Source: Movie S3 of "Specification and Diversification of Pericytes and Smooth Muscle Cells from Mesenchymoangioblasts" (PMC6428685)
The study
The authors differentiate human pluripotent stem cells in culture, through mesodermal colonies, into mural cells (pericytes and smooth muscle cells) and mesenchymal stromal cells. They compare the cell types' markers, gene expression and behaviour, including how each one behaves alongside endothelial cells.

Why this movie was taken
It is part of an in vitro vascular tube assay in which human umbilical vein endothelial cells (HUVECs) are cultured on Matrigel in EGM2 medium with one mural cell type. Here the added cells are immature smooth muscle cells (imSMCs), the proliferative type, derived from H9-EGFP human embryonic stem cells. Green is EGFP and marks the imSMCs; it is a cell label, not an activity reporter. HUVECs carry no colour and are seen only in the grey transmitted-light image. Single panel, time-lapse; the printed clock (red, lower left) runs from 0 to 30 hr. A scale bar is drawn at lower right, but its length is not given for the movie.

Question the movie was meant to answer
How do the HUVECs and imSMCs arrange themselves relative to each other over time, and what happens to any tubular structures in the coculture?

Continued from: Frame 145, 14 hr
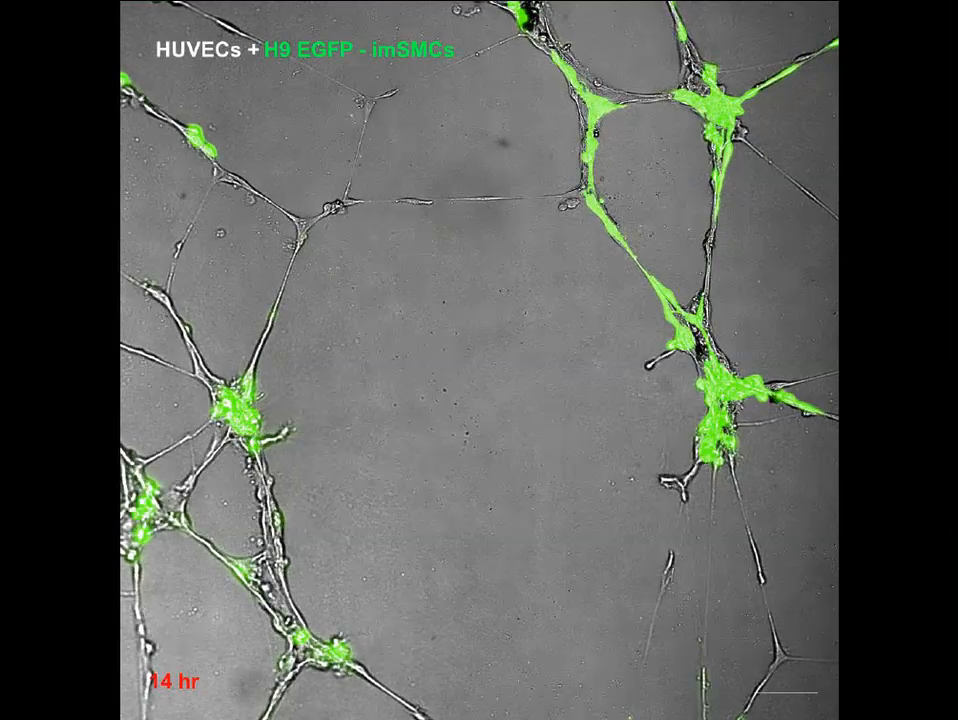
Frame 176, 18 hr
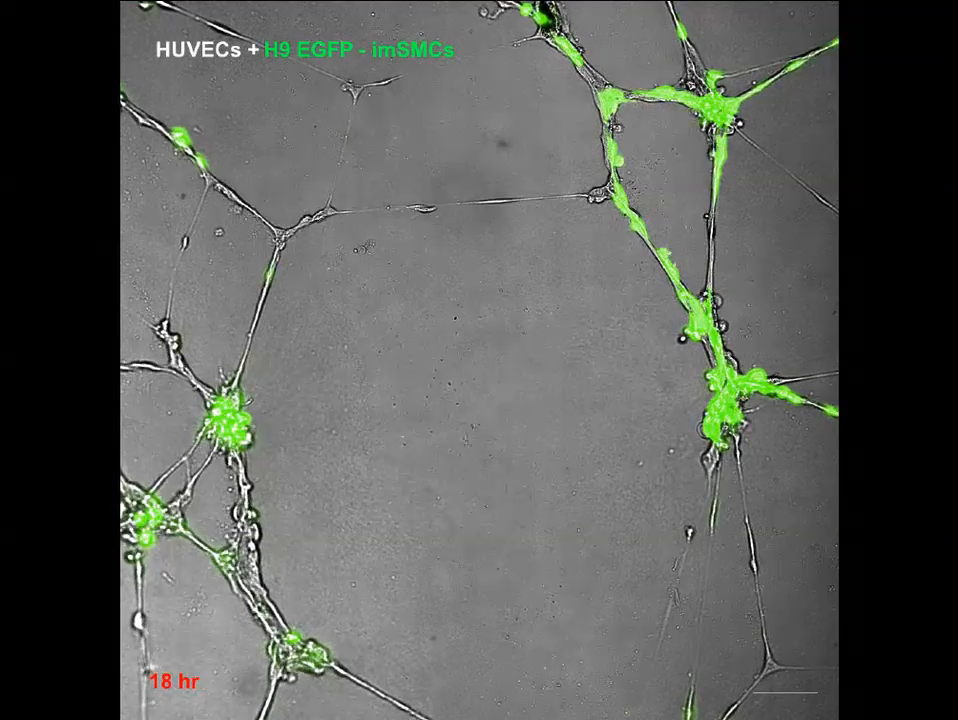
The imSMCs are now spreading over surviving HUVEC cords while contraction keeps straightening the framework. At the top of the large right-hand mesh, the imSMC node extends an arm along the bare HUVEC strand, steadily over these hours, until EGFP covers nearly all of it to the upper-central junction; this flat view cannot show whether the cells encircle the cord. Along the opposing wall, the imSMC chain thins almost to parting near 15 hr, then its cells spread back over the neck; below it, the small mesh closes. Adhesion and migration on HUVECs probably repair coverage, though stretch also redistributes these cells.

A small imSMC on the left cord climbs almost to its HUVEC junction by about 16 hr, then backs partway down, so strand guidance need not be one-way.

Poorly anchored parts go. Unlabelled side branches shorten or disappear, and a far-left HUVEC cord detaches and recoils into a knot. The long, imSMC-free HUVEC span stretches by nearly a fifth as its ends diverge, yet holds, so mural coverage is not required for survival so far.

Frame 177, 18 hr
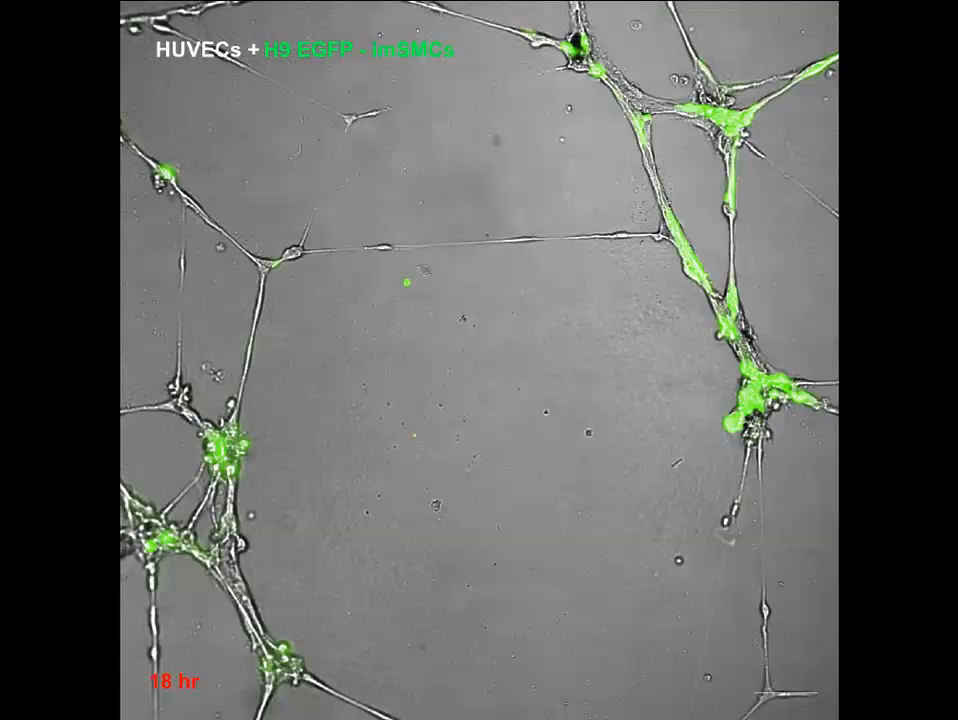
The network has jumped rather than moved: recording was evidently interrupted here, although the printed clock stays at 18 hr. The field shifts, its brightness changes and every structure is displaced at once. The imSMC-free HUVEC span between the left hub and the upper-central junction lengthens by almost a fifth in this single step, against well under one per cent in an ordinary frame. If it stretched as fast as just before or just after, two to four hours are missing, so later clock readings probably understate the age of the culture.

Across that gap the HUVEC framework persists. The upper-central junction lies further inward, the large right-hand mesh is narrower, and the long span is unbroken. Below the lower-right node, the short imSMC-bearing strand is gone, another ends in a free stub, and one long HUVEC strand survives, thinner.

The imSMC cover looks different: less EGFP lies along the top of the mesh, exposing a broad HUVEC web, and the ragged chain on the opposing wall is now a smooth spindle with bare cord above it. Retraction, migration along the cord or cell loss could each explain this, but the order of events was not recorded. The image settings also changed, so the drop in EGFP-covered area cannot be read as cell loss.

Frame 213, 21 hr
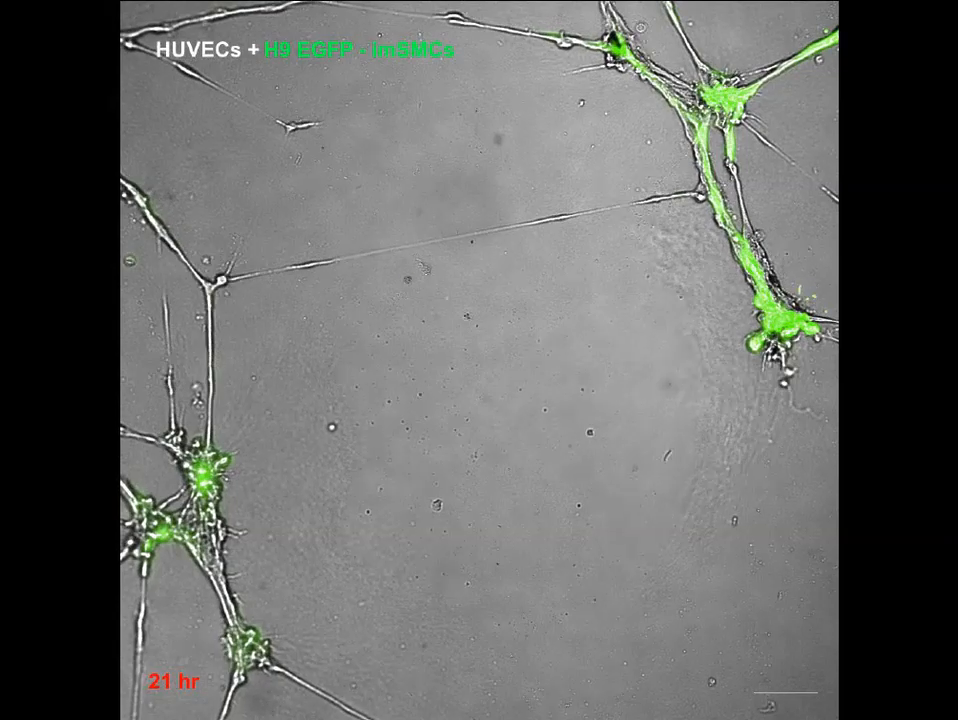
The lower-right node loses its last visible downward anchor and is then reeled into the network. It is already creeping upward when the long HUVEC strand beneath it breaks at about 19 hr on the clock. The strand's far end then withdraws, the node's stub shortens, and the node climbs about twice as fast as before. That is what release of opposing tension would produce, on top of a pull that was already winning. Roughened gel beside the moving cords probably reflects matrix strain, or a trail of remodelled gel.

The large right-hand mesh collapses from both ends: its walls zipper upward from the lower node, and the HUVEC web across its top shortens until the triangular imSMC node nearly abuts the opposite wall. imSMCs on that wall re-cover the bare cord, joining the junction to the lower node in near-continuous EGFP. This coverage is again changeable, and shortening of the cord may contribute as much as migration.

The imSMC-free HUVEC span thins and tilts as its anchors diverge, yet holds. On the left, small gaps close, and the hub's fine side branch is lost early.

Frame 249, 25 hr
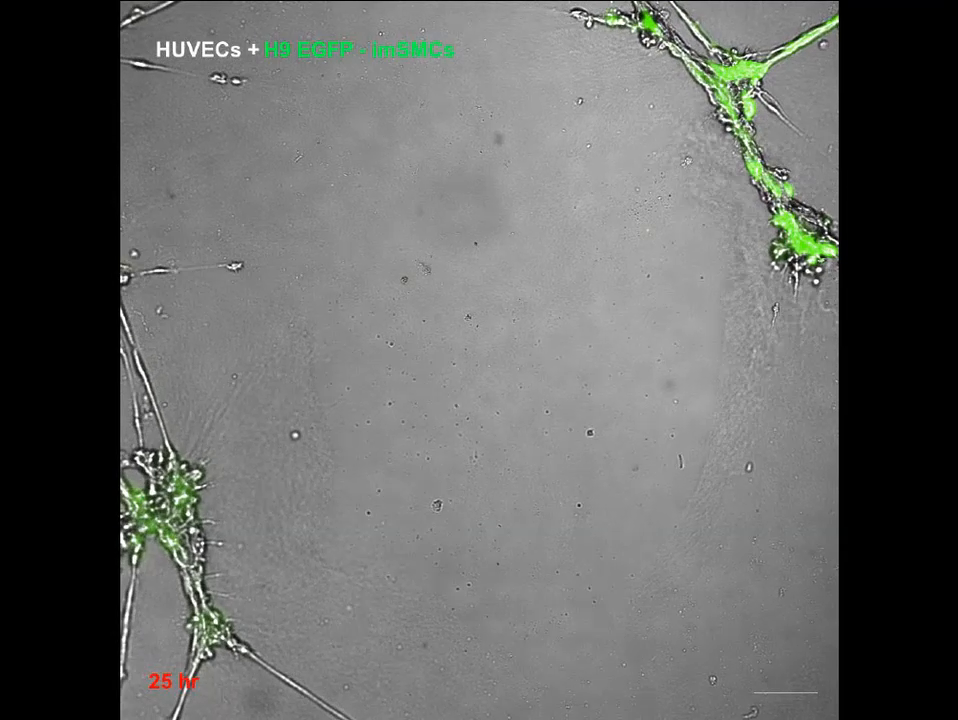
The network now breaks into separate contracting islands. The long imSMC-free HUVEC span snaps at about 22 hr, and within a few frames its left remnant has lost more than half its length, most of it between two consecutive frames (six to seven minutes), and ends in a knob. This recoil is the clearest sign yet that these spans carry tension. The right remnant kinks, shortens and is absorbed into the right-hand wall, while the shortened left one stays straight and travels with its hub. The mostly bare upper cord fails around 23 hr, cutting the last link between the groups within this field, and its end springs back just as abruptly toward the upper-central junction. Thinning spans probably gave way to pull from diverging anchors.

The imSMC-bearing right wall survives, but this does not prove bracing: it is shorter and tethered differently. The triangular node merges with it, the large mesh closes, and the lower node keeps climbing. Its near-continuous EGFP cover breaks into patches with rounded, unlabelled cells between them. One round imSMC on the lower node gradually loses EGFP by 24 hr, possibly through membrane rupture, although displacement cannot be excluded. At left, the imSMC nodes crowd into one rough cluster. Declining cell health probably now accompanies contraction.

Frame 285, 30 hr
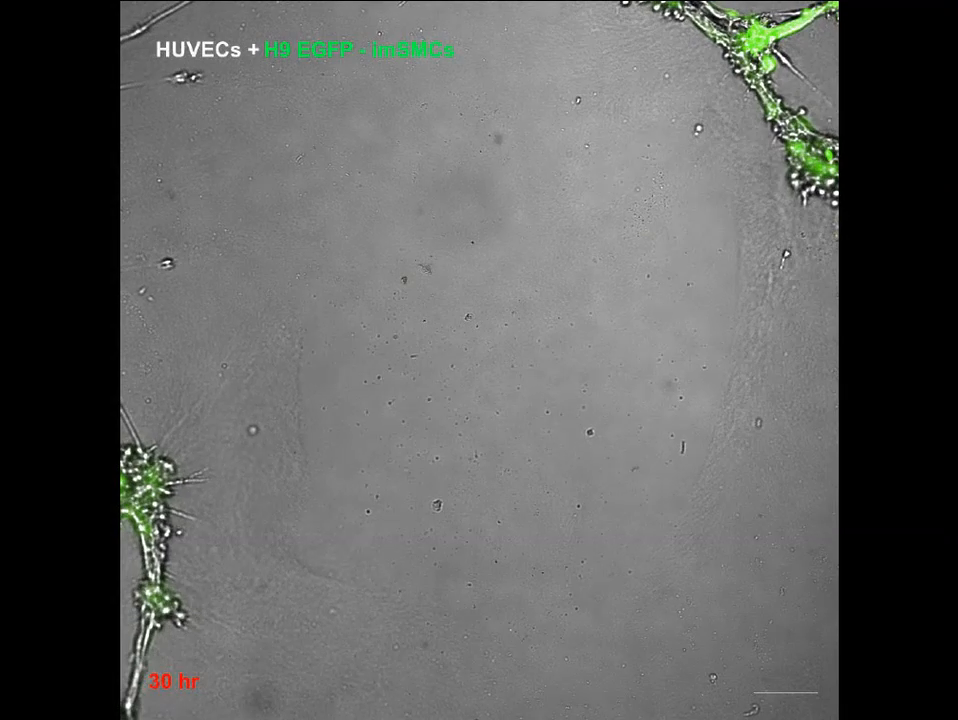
The two HUVEC–imSMC islands are now contracting apart and very probably hauling the gel with them. The left island withdraws left and the right one climbs outward, each closing up as its nodes round off. Debris beside each island travels outward with it, and beside the right island the gel's own rough texture moves at the same pace, while larger specks in the central gap hold position and a faint gel edge retreats on both sides. This excludes stage drift and strengthens my matrix-strain reading of the roughened gel: some apparent cord movement is probably gel transport, not migration.

The lower-left node loses its diagonal HUVEC tether after 26 hr; the remnant springs back to a short stub within one frame, another sign of stored tension, then shrinks to a knob, while its downward cord holds. Free HUVEC ends at far left also shorten steadily.

On the right wall EGFP becomes patchier among rounded, bead-like cells, suggesting rounding or declining health, though death is unproven. The bright upper imSMC arm stays attached.

imSMCs thus joined HUVEC cords but did not preserve the network here; without HUVECs alone, their contribution to its collapse cannot be isolated.

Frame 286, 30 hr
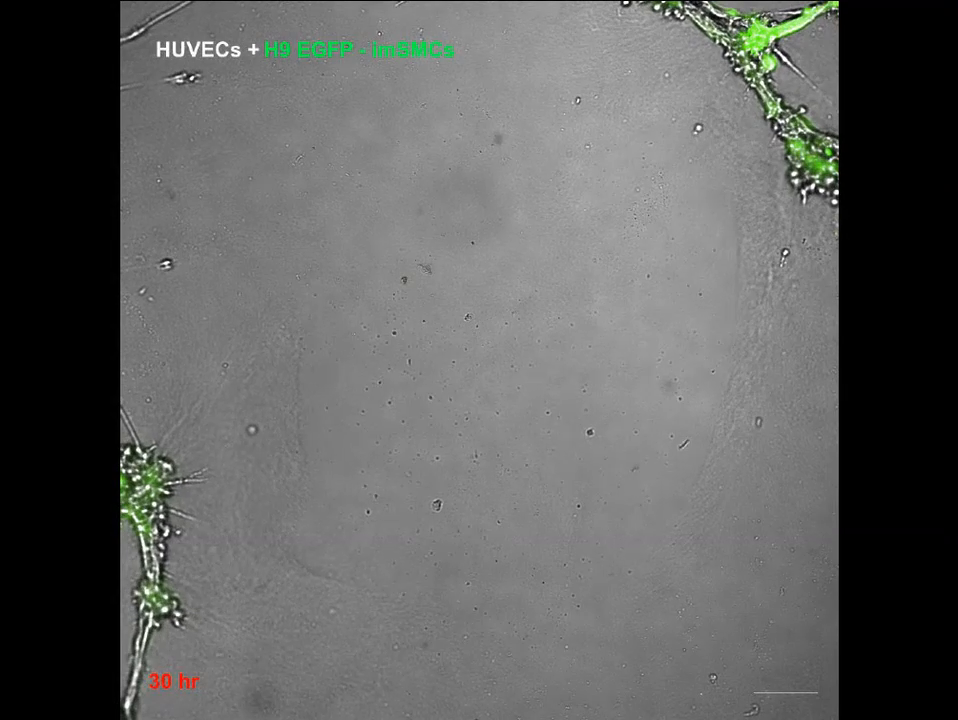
The two HUVEC–imSMC islands show no clear change in this step. The imSMC nodes, their patchy EGFP and the remaining HUVEC cords keep their shape and position, and the faint gel edges stay where they were. This is one ordinary frame interval, roughly six minutes, too short for the slow retreat to show. The stillness does not mean that contraction has stopped or that the islands have stabilised.

The only clear movement is among loose particles in the cleared central gap, where small specks shift individually and a rod-like one turns in place. Independent motion suggests that they float or rest loosely in medium, probably jostled thermally, rather than being held in gel under tension. No cell behaviour needs to be invoked.

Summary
HUVECs and imSMCs assemble a shared cord network on Matrigel, and sustained pulling, probably actomyosin contraction, later takes it apart. At 0 hr both cell types are a mixture of round and spread cells, with HUVEC cords only where cells are dense. By 3 hr HUVECs have stretched into strands and imSMCs have fused their outlines into bands, so both build the mesh walls. From about 5 hr imSMCs gather into compact nodes, and long spans thin; the EGFP-covered area halves between 3 and 10 hr. Just before 6 hr the left HUVEC bridge and the central strand let go within about ten minutes of each other. Between 8 and 18 hr neighbouring cords zipper together while imSMCs spread along HUVEC strands, withdraw and spread again. At 18 hr the recording breaks off and restarts, with perhaps two to four hours missing that the clock does not count. On the printed clock, the lower-right node then loses its last downward anchor by about 19 hr, the imSMC-free HUVEC span snaps and recoils at about 22 hr, and the upper cord goes around 23 hr, leaving two islands. These contract apart until 30 hr, very probably hauling gel with them, as their cells become rounded and EGFP patchy.

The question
The movie answers the arrangement question clearly at the scale of cords, and the fate question clearly for this field. HUVECs and imSMCs intermix from the start. The imSMCs join HUVEC strands as bands and elongated cells (3 and 8 hr), then become nodes and partial, changing cover on fewer, thicker cords (18 hr). The network does not last: by 30 hr only contracted islands and a few cord remnants remain in view. In the companion Movie S1, HUVECs with imPCs still hold connected meshes at 30 hr, despite the same recording break, so loss is not inevitable in this assay. That is one field each, with different starting cell density. Whether imSMCs destroy the network or merely fail to save it stays open: no HUVEC-only culture is shown, and cords of HUVECs alone on Matrigel are reported to become unstable and disintegrate after 24 h (PMC9600603). Lumens, and true wrapping around a tube, cannot be judged from these images.

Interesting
1. HUVEC strands may act as reusable tracks. imSMCs advanced and retreated along them, and strands outlasted lost coverage. I am fairly confident of the movement, less so of active guidance, since cord shortening also shifts cells. Labelled HUVECs, single-imSMC tracking and PDGFR-β inhibition would test guidance and one candidate signal.

2. The islands very probably transport the matrix itself. Beside the right island, gel texture and debris move outward together at the same pace while larger specks in the gap hold position; proteolysis could also help clear gel. Beads embedded in fluorescent Matrigel, with blebbistatin or protease inhibitors, would separate the two.

3. Anchorage may decide survival as much as mural coverage. A nearly bare HUVEC span lasted until about 22 hr and then lost over half its length within a few frames. The lower-right node climbed about twice as fast once its last downward anchor broke. I am confident that the cords carry tension, less so that tension alone starts the failure, since falling cell health could weaken links. Laser-cutting matched bare and covered cords, with a viability dye and HUVEC-only controls, would help distinguish these.

